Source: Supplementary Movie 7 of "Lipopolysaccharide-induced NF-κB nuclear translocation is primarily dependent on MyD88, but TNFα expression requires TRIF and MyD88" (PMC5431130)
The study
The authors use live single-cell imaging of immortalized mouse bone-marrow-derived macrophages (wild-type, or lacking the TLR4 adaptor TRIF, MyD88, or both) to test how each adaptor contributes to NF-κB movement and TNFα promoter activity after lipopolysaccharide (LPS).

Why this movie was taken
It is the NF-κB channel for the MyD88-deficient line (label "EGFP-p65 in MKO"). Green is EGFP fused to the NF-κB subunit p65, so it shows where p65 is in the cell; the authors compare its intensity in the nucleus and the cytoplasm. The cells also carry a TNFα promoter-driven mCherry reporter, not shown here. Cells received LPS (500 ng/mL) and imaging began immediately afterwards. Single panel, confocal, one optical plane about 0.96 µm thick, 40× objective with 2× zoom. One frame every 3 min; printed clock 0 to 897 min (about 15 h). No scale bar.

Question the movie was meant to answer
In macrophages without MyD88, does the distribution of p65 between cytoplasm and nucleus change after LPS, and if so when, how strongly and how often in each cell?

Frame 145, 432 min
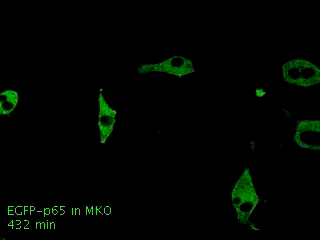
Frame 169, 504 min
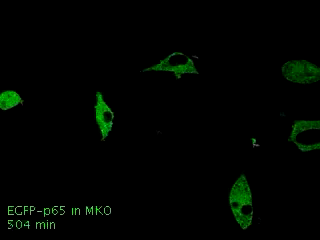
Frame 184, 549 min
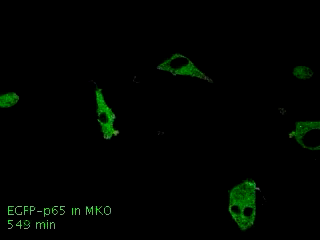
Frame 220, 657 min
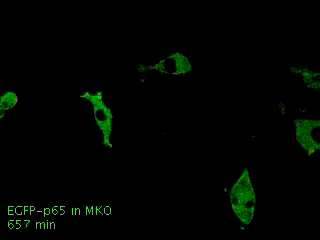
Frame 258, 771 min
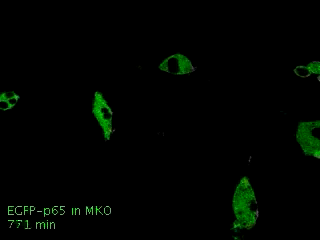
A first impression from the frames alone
Cells that probably held two or lobed nuclei go through long rounding with abnormal outcomes. Both cells show two p65-poor ovals before rounding, the upper one at 408 to 486 min. The upper cell stays round for about 100 min and then breaks into several bodies from 606 to 627 min. The bright edge cell starts spreading only by about 579 min and later shows two, then three, p65-poor compartments of unequal size. The lower opposite-edge cell, whose visible nucleus looks single, takes about 40 min from nuclear loss to cleavage and leaves two daughters. This fits multipolar or delayed mitosis when two nuclei enter together with extra centrosomes. The tapered cell also has two nuclei but never enters mitosis. LPS-driven death and vacuole formation are live alternatives, and chromosomes are not labelled.

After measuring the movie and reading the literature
Two macrophages divide slowly and abnormally
Two mouse macrophages, one with a large lobed nucleus and one apparently with two nuclei, rounded up for a long time and gave abnormal products, but a macrophage with one ordinary-looking nucleus in another movie was just as slow, so extra nuclei are not shown to be the cause.

No DNA, centrosome, spindle or death marker and no unstimulated movie is available, so the proposed cause, extra nuclei bringing extra centrosomes, cannot be tested. The one comparison possible went against it.

What is seen is slow, abnormal mitosis in 2 of 2 named edge cells. In the upper right cell the p65-poor nucleus vanishes at 501-504 min while the cell is still spread; fluorescence becomes even and slightly dilute, and bright field shows refractile rounding 6-9 min later. The bright left cell does the same at 507-513 min. In 3 of 3 timed TKO or DKO divisions this sequence leads to two daughters, so death without mitosis is unlikely.

The upper cell stays round about 102-108 min and becomes several bodies, some shrunken and granular; death of some products is plausible but untested. The bright cell separates a second body after about 70-80 min. By eye that body seems to rejoin it at 660-666 min, but measured areas show no clean step and the frame edge cuts the cell, so rejoining is about even odds. It later shows two, then three, unequal holes, probably nuclei but unlabelled.

The two-nucleus premise holds clearly for 1 of 2 cells. The bright cell has two holes in 105 of 160 frames. The upper cell has one connected lobed hole in 157 of 160 and splits in 12 of 168 under a looser test, though it is large: about 235 px against about 140 px in a one-hole neighbour.

Four comparison divisions took 27-42 min: TKO 42, DKO about 30 and 27, MKO lower right 42. A fifth, a wild-type cell with one ordinary-sized hole, stayed round about 108-114 min and then lobed. Slow, lobed exit therefore occurs without two visible nuclei. Lobing also occurs in a successful DKO cleavage, so it does not prove a multipolar spindle.

Figures 1-3 and S2 and the text do not report these events; dividing cells were excluded. The nearest paper opened, PMC4751386, already shows myeloid binucleate cells re-entering mitosis and failing cytokinesis; PMC3208627 shows multipolar division of binucleate cells. What remains is another instance, in two cells, with no new mechanism.

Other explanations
1. Slow mitosis from another cause (light exposure, LPS, line-wide chromosome instability), independent of nuclear number: about 50%. For: WT one-hole cell. Against: 4 of 5 comparison divisions took 27-42 min at the same stated LPS dose and imaging settings.
2. Death of at least one product after mitosis in the upper cell (can accompany the above): about 45%. For: shrunken, refractile, granular and ring-shaped bodies. Against: GFP is kept for about 4.5 h; strong lobing also occurs in a successful DKO cleavage. No death marker.
3. Death without mitosis: about 7%. Against: about 100 min of intact rounding after hole loss.
4. Later holes in the bright cell are vacuoles: about 25%. Against: size similar to the earlier holes, no matching vacuole edges in bright field, but resolution is low. Untested without a DNA label.
5. The bright cell's sibling moved out of view instead of rejoining: about 50%. For: frame edge; no area step. Against: the dividing rim disappears within 3-6 min and the outline looks larger (by eye).
6. Nuclear entry of p65 rather than nuclear breakdown: about 5%. Against: fluorescence becomes even rather than nuclear-enriched, and rounding follows.

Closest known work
Nearest, opened in passages: PMC4751386. Myeloid precursors given RANKL become 4C binucleate by incomplete cytokinesis; some re-enter mitosis and fail again (8C), others finally divide. Same: macrophage-lineage binucleate cells re-entering mitosis. Differs: RANKL, cell-cycle reporter; here MyD88-null immortalised macrophages with LPS and no DNA label.
PMC3208627 (opened in passages): most cytochalasin-made binucleate cells enter mitosis; multipolar division 33% in p53-null against 1% in normal mouse fibroblasts. Same: two nuclei before mitosis. Differs: spindle and centrosomes stained, not macrophages. I found no mitotic-duration comparison in the passages read.
PMC5127043 (opened in passages): nanoparticles make RAW264.7 macrophages binucleate by hampering cytokinesis.
PMC11287020 and PMC5474744: abstracts only.
Left as new: only the instance, 2 cells in this line; no new mechanism. Searches on LPS and macrophage polyploidy gave no direct match.

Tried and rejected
- Rejoining of the bright cell's sibling by GFP and bright-field area: no clean step, not confirmed.
- Half-median hole count did not find two holes in the upper cell; a threshold sweep found 12 of 168 frames.
- First TKO crops misplaced, redone.
- DKO lower-left division and TKO central cell not timed: onset unclear or before recording.
- DKO right cell: the automatic hole measure barely sees its nucleus (4 px at frame 265), so its onset is by eye.
- Dark-rim counts failed for the bright edge cell.
- Counting final pieces by GFP abandoned: one thin plane, overlapping bodies.
- mCherry movie shows only a fixed speck in the two frames viewed.

